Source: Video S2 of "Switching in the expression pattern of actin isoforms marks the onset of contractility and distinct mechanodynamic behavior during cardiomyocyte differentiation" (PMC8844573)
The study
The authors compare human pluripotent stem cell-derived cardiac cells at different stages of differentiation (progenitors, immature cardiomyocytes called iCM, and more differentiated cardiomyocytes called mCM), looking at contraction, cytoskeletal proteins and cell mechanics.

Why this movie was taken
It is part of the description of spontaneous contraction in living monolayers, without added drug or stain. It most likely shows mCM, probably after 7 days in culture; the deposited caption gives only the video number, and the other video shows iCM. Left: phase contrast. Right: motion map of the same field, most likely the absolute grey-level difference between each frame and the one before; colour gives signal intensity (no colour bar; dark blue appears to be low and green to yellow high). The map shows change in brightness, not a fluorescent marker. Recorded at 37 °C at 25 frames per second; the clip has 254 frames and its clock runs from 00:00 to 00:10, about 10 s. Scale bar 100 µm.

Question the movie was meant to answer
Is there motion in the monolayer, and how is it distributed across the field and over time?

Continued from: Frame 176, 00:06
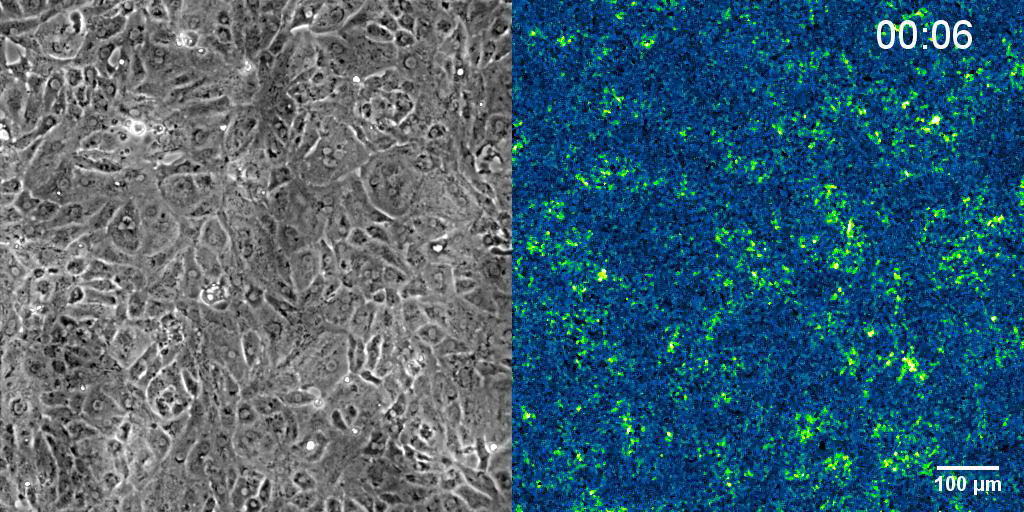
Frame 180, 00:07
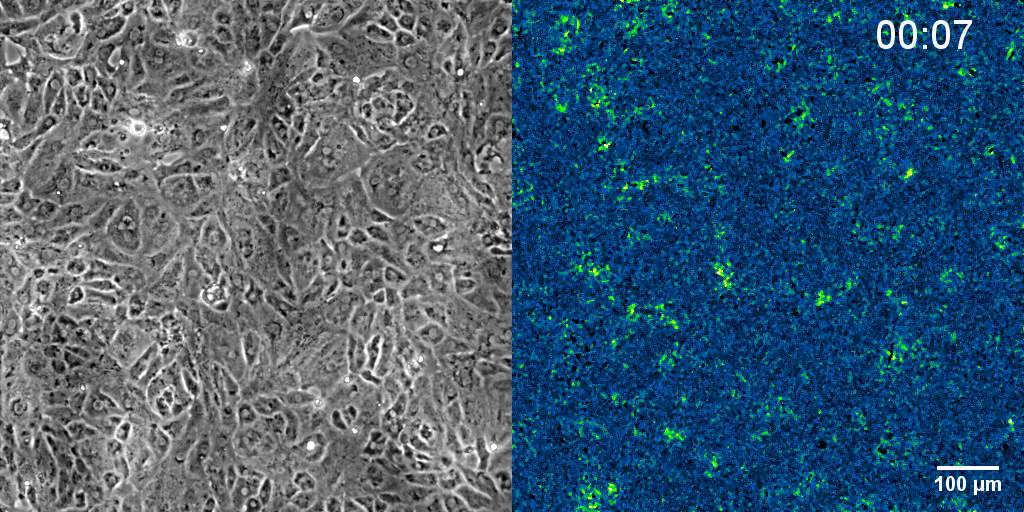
The sheet completes the shortening phase of its third beat and slows toward a near stop, probably close to peak contraction. Its cells were still speeding up at the previous frame: motion peaks about 40 ms later across the whole field, then fades over about 120 ms to a few small groups. As in the earlier beats, this fits a fast, shared calcium rise, after which cross-bridges pull against growing resistance from neighbours, adhesions and the cells' own elasticity.

Cells again finish unevenly. A large packed cluster moves strongly at the peak but has almost stopped now, whereas a compact group roughly 50 µm across and a narrow row several hundred micrometres from the cluster keep moving. The compact group was already active at the peak, so slower calcium or myosin kinetics, or passive pulling, explains its lingering better than late excitation. Relaxation is not yet visible; it should follow as another burst.

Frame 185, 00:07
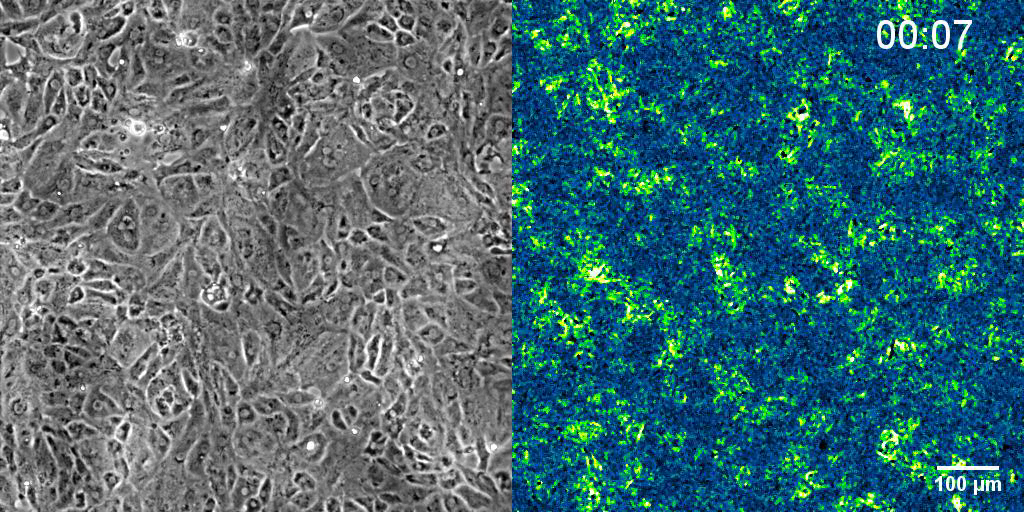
The sheet relaxes from its third beat as predicted: after near-standstill for about 40 ms, a few groups of cells start to move, the burst becomes field-wide within about 80 ms, and it is still strong now. Calcium is probably leaving troponin, so cross-bridges detach and stored elastic strain pulls the cells back out. Phase contrast again shows cell edges returning toward rest, and three beats with the same paired bursts make this reading robust.

The order within the burst is informative. One elongated group moves first and is past its own peak by now, and a rounded cluster that joined early has largely quietened, whereas the compact group and others that were slow to finish shortening move strongly only in the last two frames. These late shorteners thus again relax late, which suggests longer-lasting calcium or slower cross-bridges there, or their being carried by neighbours. The link is not general: across the whole field, finishing shortening late predicts relaxing late only weakly. Early motion also favours one side of the field, but without a sharp front. Regional differences in action potential duration or mechanical load could produce this stagger; slow conduction is less likely, because shortening began almost together.

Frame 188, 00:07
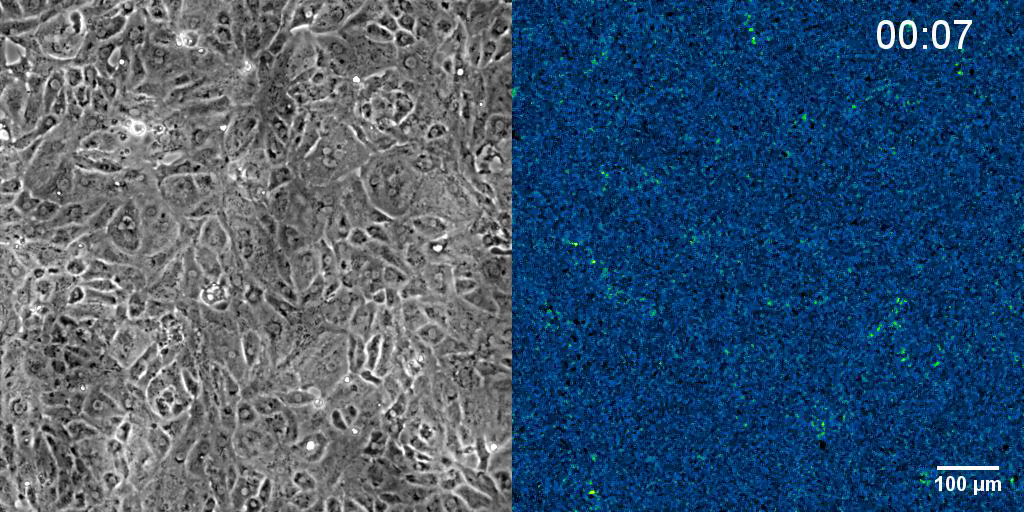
The sheet runs down the fast part of its third relaxation. Over about 120 ms motion fades across the whole field, leaving only traces in a few small groups. Most cells are well on the way back, with calcium probably low and cross-bridges largely detached, but phase contrast still shows about a fifth of the peak displacement to recover, the same small remainder as after the earlier beats. Little elastic recoil is left to work against viscous drag.

Cells again settle unevenly. About 40 ms into the fade, a strip roughly 100 µm long and a distant group of slender, packed cells still move strongly while most of the sheet weakens; both linger another frame, and the slender cells keep a trace now. A similar strip lagged in the second beat, so the delay probably reflects a lasting local property, such as slower calcium removal, slower myosin kinetics or different mechanical load. A compact group that moved strongly at the start stops sooner, so strong motion alone does not make cells finish last. No front links the late groups. Passive carriage by neighbours remains possible.

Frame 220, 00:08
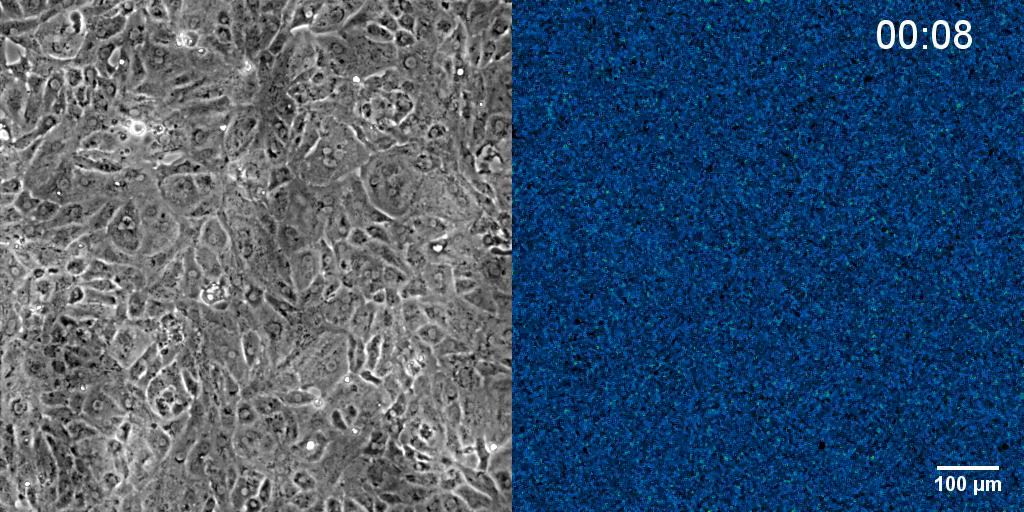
The sheet finishes its third relaxation and rests. The traces left in the slender cells and other small groups fade within about 0.1 s, and for the next 1.2 s or so no frame of the motion map shows anything but even speckle. In phase contrast the last fifth of the displacement fades smoothly to a few per cent over the same pause, probably a slow relaxation phase. The late strip and the slender cells stay as still as their neighbours, so their lag again looks like slow finishing of a shared beat, not separate firing.

The same long pause has now followed all three beats, without a visible aftercontraction or early local beat. Repeated quiet suggests that calcium removal keeps pace with each beat and that no second pacemaker is strong enough to interrupt the pause. Cell borders return to the same places after each beat, so adhesions and junctions appear to bear the repeated pulling without visible slippage.

Underneath, the pacemaker membrane is probably drifting toward threshold, unseen. If the rhythm holds, a fourth beat should come at about 9.5–10 s, just before the clip ends.

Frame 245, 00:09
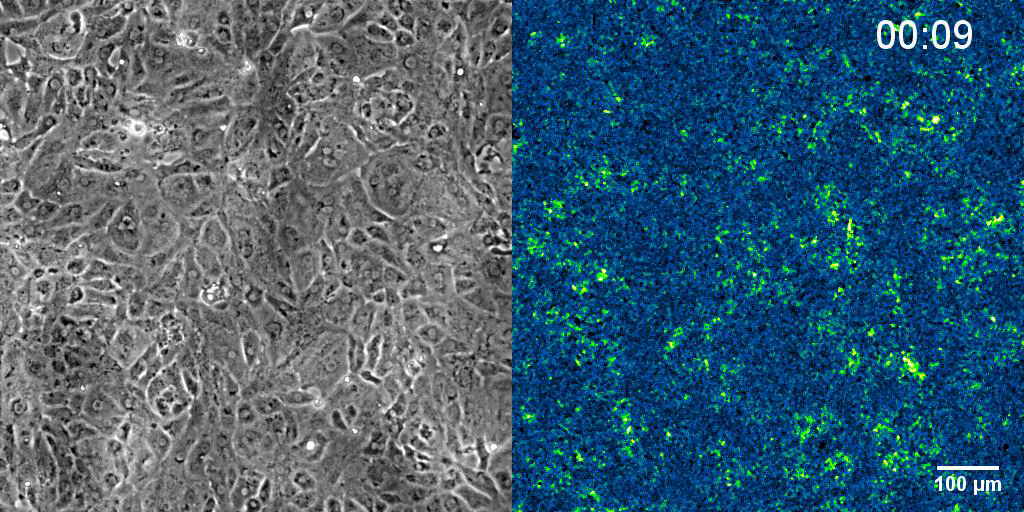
The sheet fires its fourth beat, within the predicted window. It rests for almost another second, making about 2.2 s of quiet in all, without a visible local twitch in any frame. Within 40 ms of the last quiet frame, cells then move across the whole field. Motion that follows directly on rest is the start of shortening, driven by a new calcium rise, and it is probably still building, because earlier beats moved more strongly at their height.

Three intervals now lie within one frame of 2.8 s, or about 21 beats per minute. This strengthens the case for one dominant pacemaker, inside or outside the field, whose diastolic drift repeats closely, and for calcium stores that refill between beats.

Motion is again strongest in packed groups, including a compact group of slender cells about 50 µm across, and weak over many large, flat cells. This recurring unevenness probably reflects lasting differences in contractility, load or edge contrast, not failed excitation. Relaxation should follow, but the clip may end before it finishes.

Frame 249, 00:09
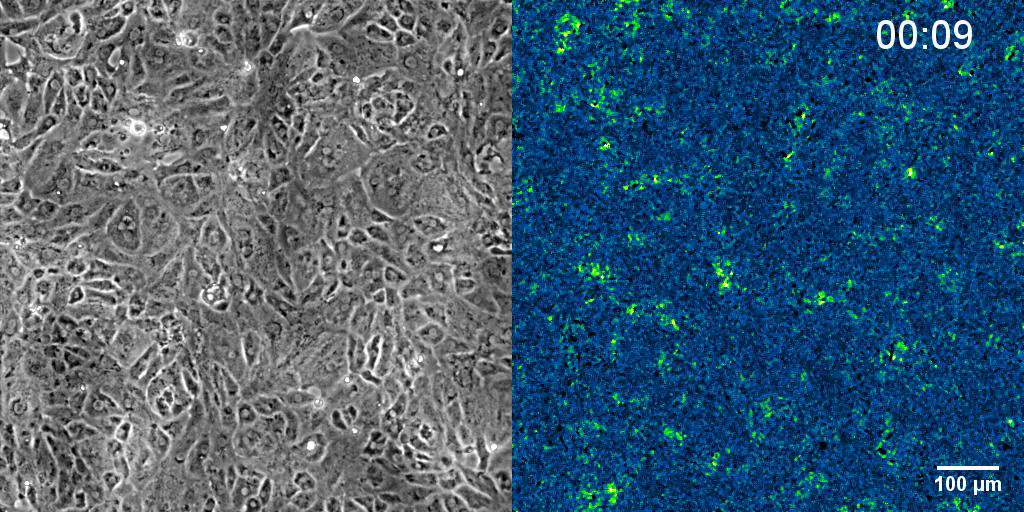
The sheet completes the shortening of its fourth beat and slows toward near-standstill, probably close to peak contraction. The previous frame caught shortening still building: motion peaks field-wide about 40 ms later, then fades over about 120 ms to a few small groups. This nearly repeats the third beat's time course, so calcium release and cross-bridge kinetics are probably recovering well between beats.

The cells finish unevenly again. A large packed region moves strongly at the peak but is almost quiet now. A compact group about 50 µm across, a narrow row and a few other patches linger. The compact group already moves modestly at onset, reaches full speed at the peak and then persists, as expected if its calcium or myosin acts more slowly, or if neighbours pull it passively. Late excitation fits less well, because it starts with the sheet and no front reaches it. A compact group and a narrow row also lingered in the third beat, suggesting a lasting local property.

Relaxation is not yet visible, and only about 0.2 s of recording remains, so the clip will probably end during it.

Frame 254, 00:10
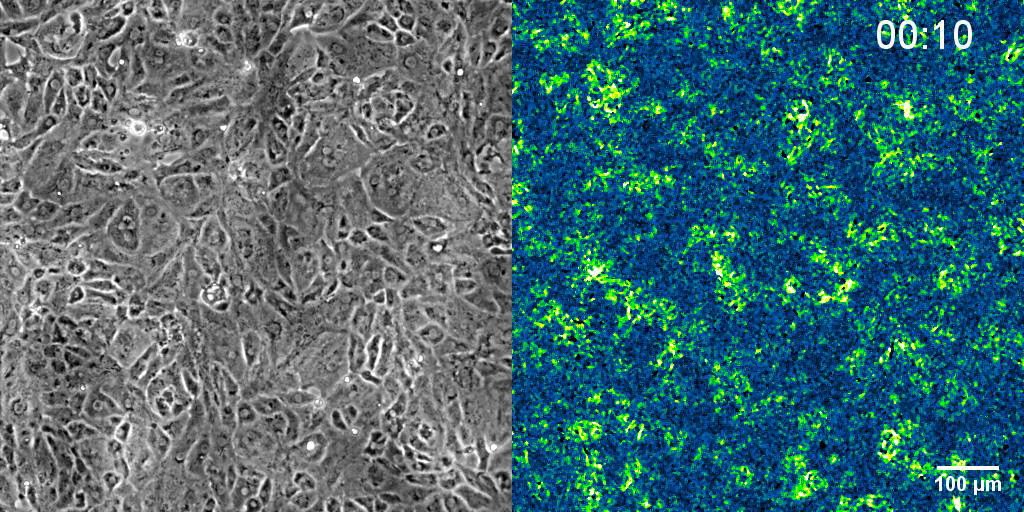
The sheet relaxes from its fourth beat, and the recording ends before it comes to rest. After near-standstill for about 40 ms, a few groups of cells start to move, mostly toward one side of the field, and within about 80 ms motion is field-wide; it is still strong now. Calcium is probably falling and cross-bridges detaching, so stored elastic strain lengthens the cells, as in the three earlier beats.

The stagger also returns. An elongated group moves among the first, and a rounded packed cluster that joined early has largely quietened, while groups toward the opposite side strengthen. The compact group that finished shortening late moves strongly only in the last two frames, which again suggests slower calcium or myosin kinetics, or passive carriage.

Over ten seconds, four shared beats about 2.8 s apart fit a single coupled pacemaker rhythm, with local differences mainly in how cells finish shortening and relax. The movie measures neither force nor calcium, so the cause of those differences stays open.

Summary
This confluent sheet of human stem cell-derived cardiac cells behaves as a coupled, self-exciting tissue. It rests for over a second, then beats four times, starting near clock 00:01, 00:04, 00:06–00:07 and 00:09, at intervals within one frame of 2.8 s (about 21 beats per minute). In each beat, cells across the field start moving nearly together and slow to a near-standstill, with their edges displaced by roughly half a micrometre, in places over 1 µm. They then move back toward where they started, which identifies the second burst as relaxation. The fast part of a cycle takes about half a second; about a fifth of the displacement then seems to fade slowly over the next second. The clip ends during the fourth relaxation.

From other work, a slow pacemaker drift probably triggers an action potential that gap junctions share. Calcium then lets myosin pull on actin, and its removal lets elastic recoil lengthen the cells. Voltage, calcium and force were not measured. Cells differ more in how they finish shortening and relax than in when they start, and the pauses show no visible local beats.

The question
Yes, the monolayer moves spontaneously, in brief field-wide episodes separated by roughly 2 s of quiet. The movie answers clearly for presence and timing: the 00:00 and 00:01 rest frames show only even speckle, the first 00:04 frame shows scattered groups starting the second beat, and the 00:07 and 00:10 frames show groups moving throughout the field. In the paper's other movie, by contrast, only about a quarter of the field moves, in separate clumps that start up to about 0.4 s apart.

For distribution the answer is partial. Motion is patchy, strong in many packed groups and weak over several large, flat cells, but the map mixes movement with edge contrast, so weak signal does not prove weak contraction. The map alone gives no direction; phase contrast adds it, but not force, and 40 ms sampling cannot locate the pacemaker or conduction path.

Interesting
First, the relaxation patterns at 00:07 and 00:10 nearly match, with the same groups active, and the pattern of cell displacement at peak contraction repeats from beat to beat. Contractility or mechanical load may be a lasting local property; I am confident of the repetition but not the cause. Traction force microscopy, then sarcomere staining of the same field, could separate these.

Second, shortening starts almost together, but relaxation is more staggered and seems to end in a slow phase, as reported in similar sheets (PMC7511828). Some late shorteners also relax late, though across the field the link is weak. Calcium removal, myosin kinetics or action potential duration may vary between cells, or neighbours may carry them; moderately sure of the stagger, less of the slow phase, which image compression could exaggerate. Faster uncompressed imaging of calcium, voltage and displacement together, with partial SERCA inhibition, would test this.

Third, several large, flat cells give little map signal, yet in phase contrast some of them shift as far as typical cells or farther. They may be low in contrast, or non-myocytes or immature myocytes pulled by neighbours; low confidence. Troponin T and fibroblast-marker staining after tracking embedded beads would help.

